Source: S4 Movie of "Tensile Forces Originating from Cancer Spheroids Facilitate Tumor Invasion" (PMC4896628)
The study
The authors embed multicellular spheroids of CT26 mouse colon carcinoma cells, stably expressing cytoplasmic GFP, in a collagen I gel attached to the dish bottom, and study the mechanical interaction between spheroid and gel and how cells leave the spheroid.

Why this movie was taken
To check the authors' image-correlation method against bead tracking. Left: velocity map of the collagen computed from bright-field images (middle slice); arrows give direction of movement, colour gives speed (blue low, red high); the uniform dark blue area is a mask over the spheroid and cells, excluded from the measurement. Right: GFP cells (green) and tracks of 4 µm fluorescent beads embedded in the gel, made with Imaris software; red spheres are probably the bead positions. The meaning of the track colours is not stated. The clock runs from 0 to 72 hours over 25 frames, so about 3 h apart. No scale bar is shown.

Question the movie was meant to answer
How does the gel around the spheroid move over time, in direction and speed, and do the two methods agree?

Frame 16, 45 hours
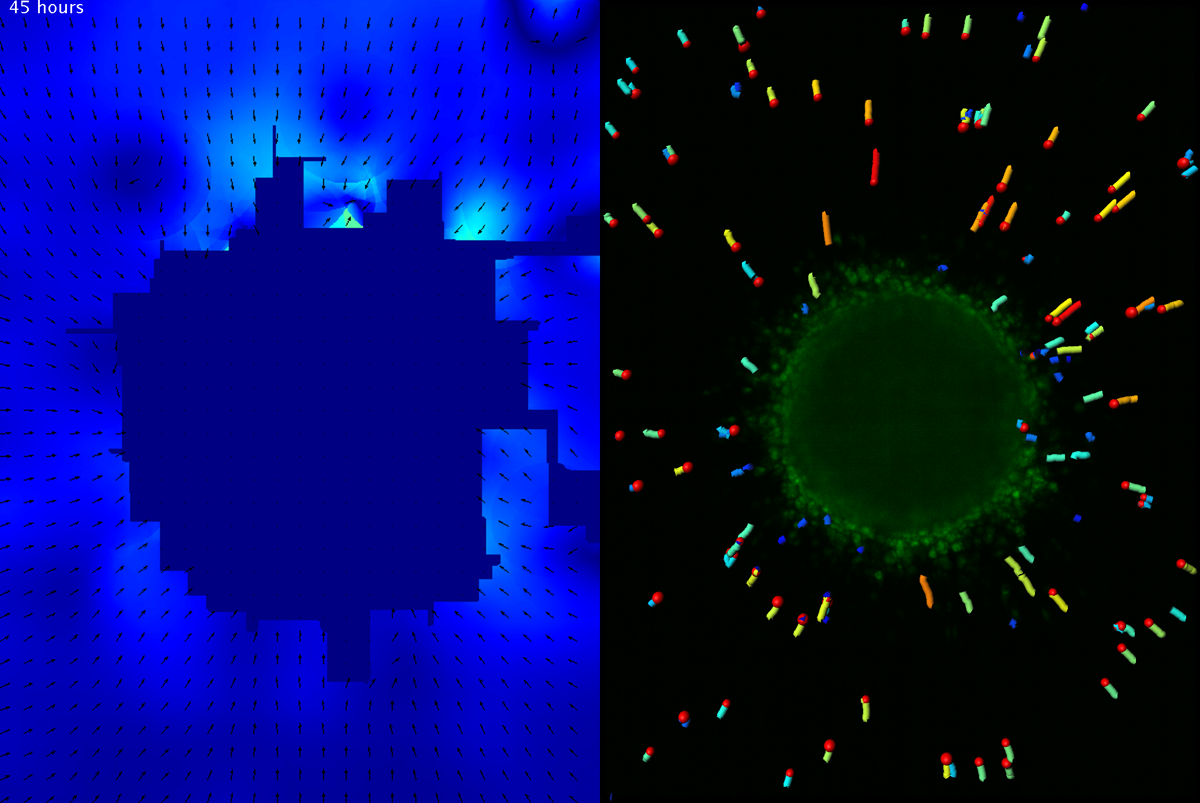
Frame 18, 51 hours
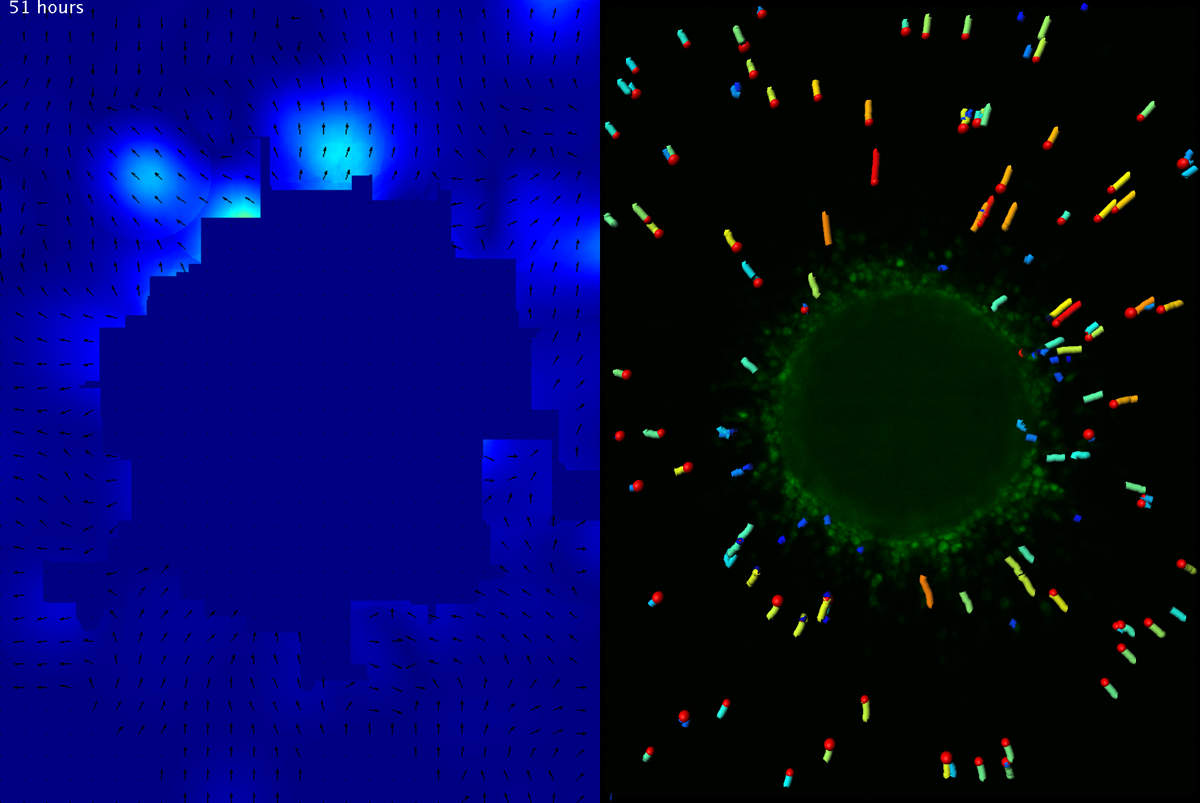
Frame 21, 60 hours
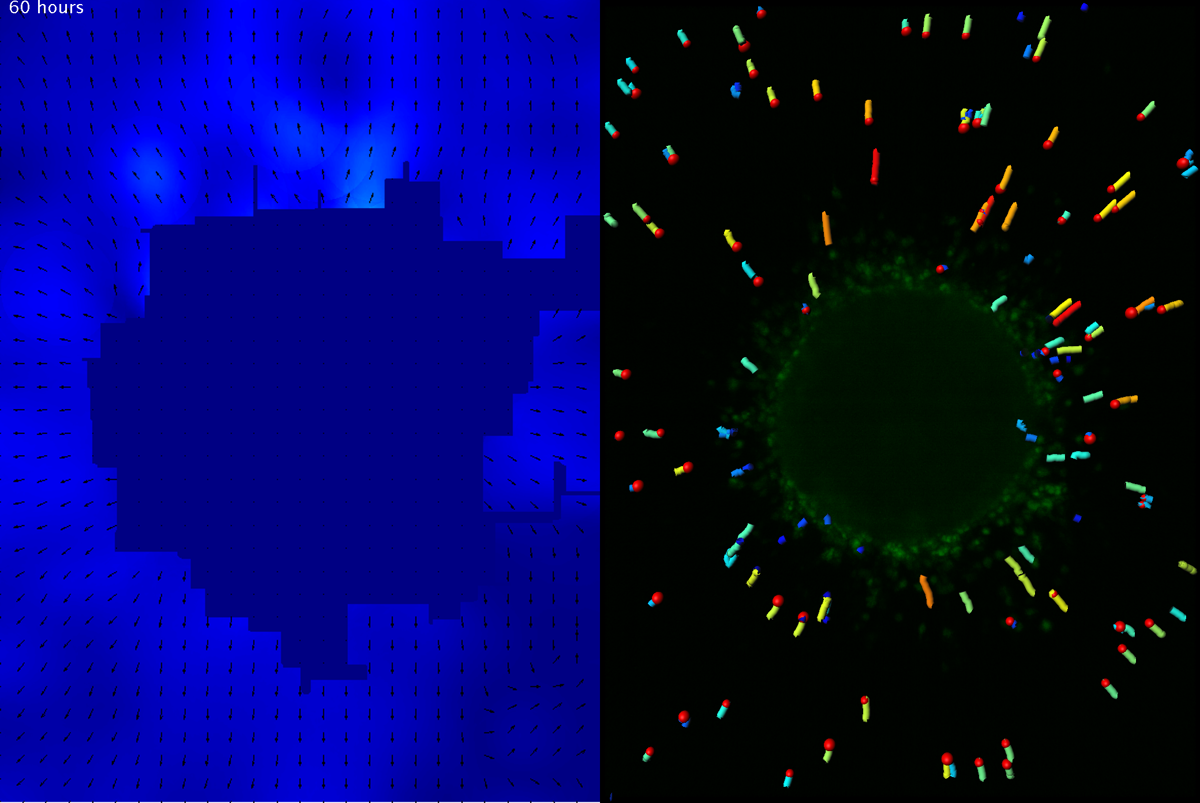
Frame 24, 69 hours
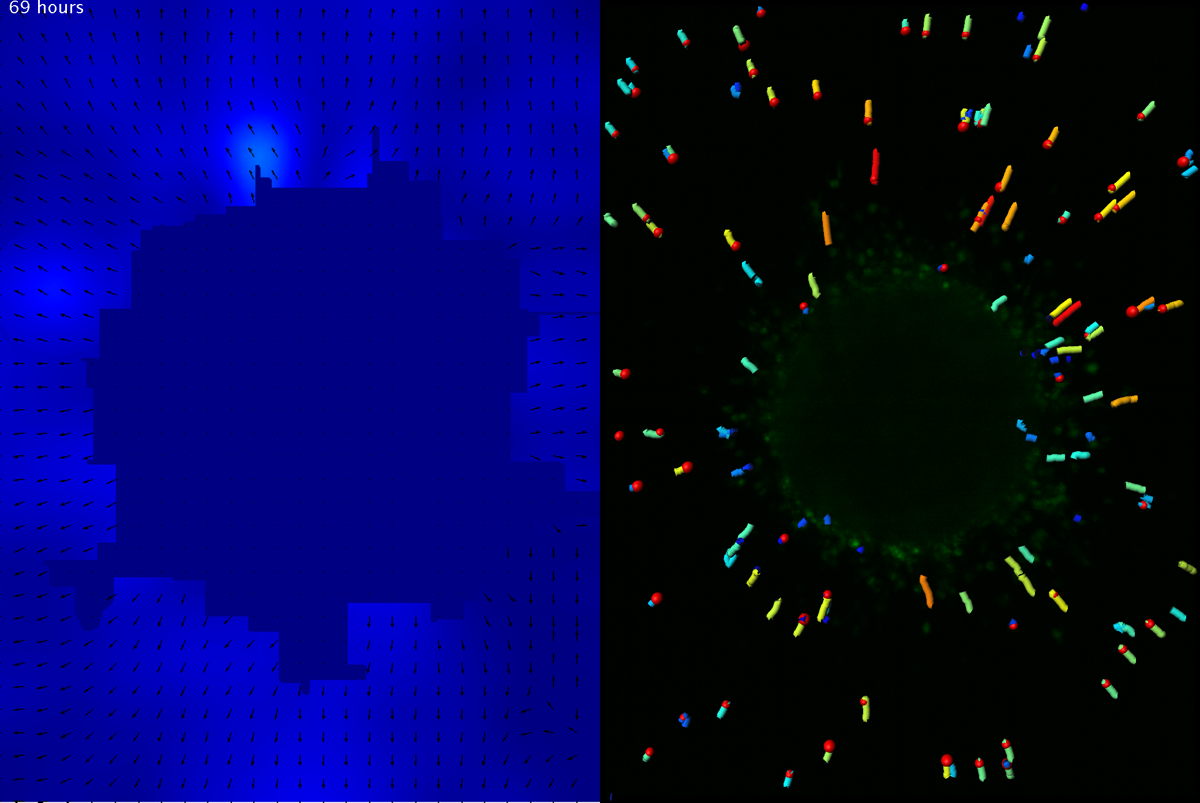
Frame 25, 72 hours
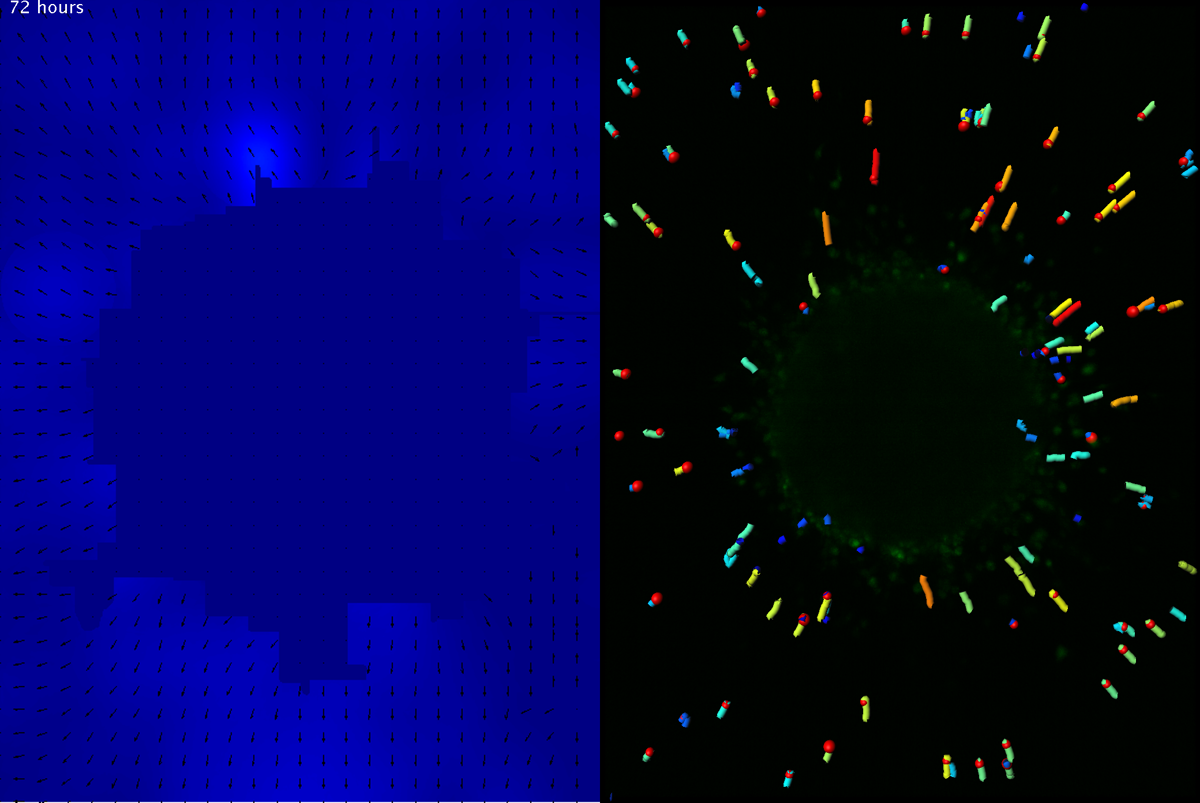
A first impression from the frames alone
The late outward flow does not have the rim-centred speed profile of the inflow. Frames: early inflow is strongest beside the spheroid and falls with distance. Apart from a few local pockets, the outward flow at 60–69 h looks almost even from near gel to far gel. Inference: simple recoil from loss of pull at the rim, or pushing by the spheroid, should be strongest near the rim. A flat profile, or one that rises with distance, would instead suggest relaxation throughout the stretched network, gel swelling, or a slow focus or magnification change. Beads also move outward, so reversal is supported, but its source is not. Low speeds are compressed into a narrow part of the scale, so a weak gradient could be hidden.

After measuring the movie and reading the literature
Late gel outflow follows its earlier inflow
In one tumour spheroid, after two days of inward pull, nearly all tracked beads in the gel (109 of 110) drift slowly back outward, each by roughly a tenth of its own earlier inward movement, which fits partial recoil better than uniform swelling or a magnification change, though the cause was not tested.

The first reader saw gel drift outward at 60-69 h at nearly even speed near and far, and argued that simple recoil should be strongest at the rim. What follows is one spheroid. No cell-free gel, drug relaxation, fixed marker or second spheroid was available, so cause is inferred.

Seen: the reversal. In S3, the same spheroid without overlay, 109 of 110 beads move outward over frames 20-25, including 18 of 18 of the farthest. Bright-field correlation agrees. Imposed synthetic motions were recovered closely.

Partly seen: the even profile. Read back from its colours, the published map falls about twofold outward in frames 23-24, hidden in the dark end of the scale; frames 20-21 are flatter. Bead speed falls from 0.38 to 0.25 px per frame between 200-260 and beyond 380 px, exponent 0.71 [0.39,1.11]. Against this, a flat law predicts held-out beads as well as 1/r, the last 9 h allow an exponent of zero, and my PIV is flatter. The outflow is certainly less rim-centred than the first hours of inflow (1.89), but it matches inflow at its peak (0.63) and as it slowed (0.58). The reader compared it with the wrong stage.

That undercuts the inference that recoil must be rim-centred. Collagen loaded by spheroids decays slowly with distance, so recoil should resemble the broad accumulated inflow. A fixed fraction, about 12%, of each bead's own inflow predicts its outflow better than flat, 1/r, 1/r^2 or proportional laws for 3 of 4 inflow windows; it fails with the first 12 h as template. The match survives removal of distance, although local softness could also produce it. Swelling about the centre or magnification predicts rising speed and fits worse, though a minor share remains possible because the fitted term depends on the inflow window. A linear growth push, 1/r^2, fits poorly beyond 190 px, and growth was faster while gel moved inward; near the rim it may matter.

Not separated: falling pull and relaxation within the network.

The authors explain late slowing by stiffening and say it is not release of force by invading cells. Stiffening alone would not reverse flow, but their speed averages carry no sign, and nothing I read or viewed mentions the outflow. Related work reports pull fading over days and outward motion in brief relaxations. This is a modest, single-spheroid case of a known kind.

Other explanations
1. Magnification change or uniform swelling about the centre (about 5% as main cause): speed should rise with r; proportional-to-r is worse than flat in all 4 inflow windows' comparisons (0.51-0.52 against 0.46). As an added term it is 0.086±0.118 px at r=300 px with frames 7-15 as reference, but 0.274±0.093 with frames 1-16 and 0.848±0.071 with frames 1-5, so a minor share is not excluded. StackReg was applied to the images.

2. Even network-wide viscoelastic relaxation, truly flat (about 20%): as good as 1/r among distance laws, and allowed by beads at 22-25 and by PIV; loses to per-bead recoil in 3 of 4 windows.

3. Spheroid growth push (about 15%, mostly near the rim): core grows 141->160 px in frames 17-25. 1/r^2 is the worst distance law or near it, and exponent 2 is excluded at r>190 px. Growth was faster (94->121 px, frames 1-9) while gel moved inward. Push through stiffened fibres could decay slowly and is not excluded.

4. Colour compression: explains much of the even look at frames 22-24, not the reversal.

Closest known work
Nearest: PMC7192581 (opened). Same: broad radial fields with load-dependent decay exponent, and radially symmetric outward matrix motion when Luminal B spheroids relax. Differs: twitches last about 20 min. Left as new here: a slow, lasting, undrugged reversal over 15+ h in one CT26 spheroid that follows each bead's own inflow.
PMC4791242 (opened): HT1080 spheroid pull falls 9-fold over 3 days; no outward profile in passages read.
PMC11069407 (opened): states that others saw gel expansion or relaxation of contractile stress by invading cells; those cited papers were not opened, and may hold this result.
PMC7854660 and PMC13639091 (opened): no late outflow in passages read.
PMC13768457: search opening only.

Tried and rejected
Debris clump as fixed reference: it moves in about 5 px, then out about 1 px, so not dish-fixed. Slow beads as dish-fixed control: none stationary; the slowest (5.4 px in) came out 0.5 px. Repeated or spliced frames: none seen. PIV near the rim: cells enter the windows, not relied on. S5: quantised. Early inflow (frames 1-5) as recoil template: fails. Rim-first reversal: not established.

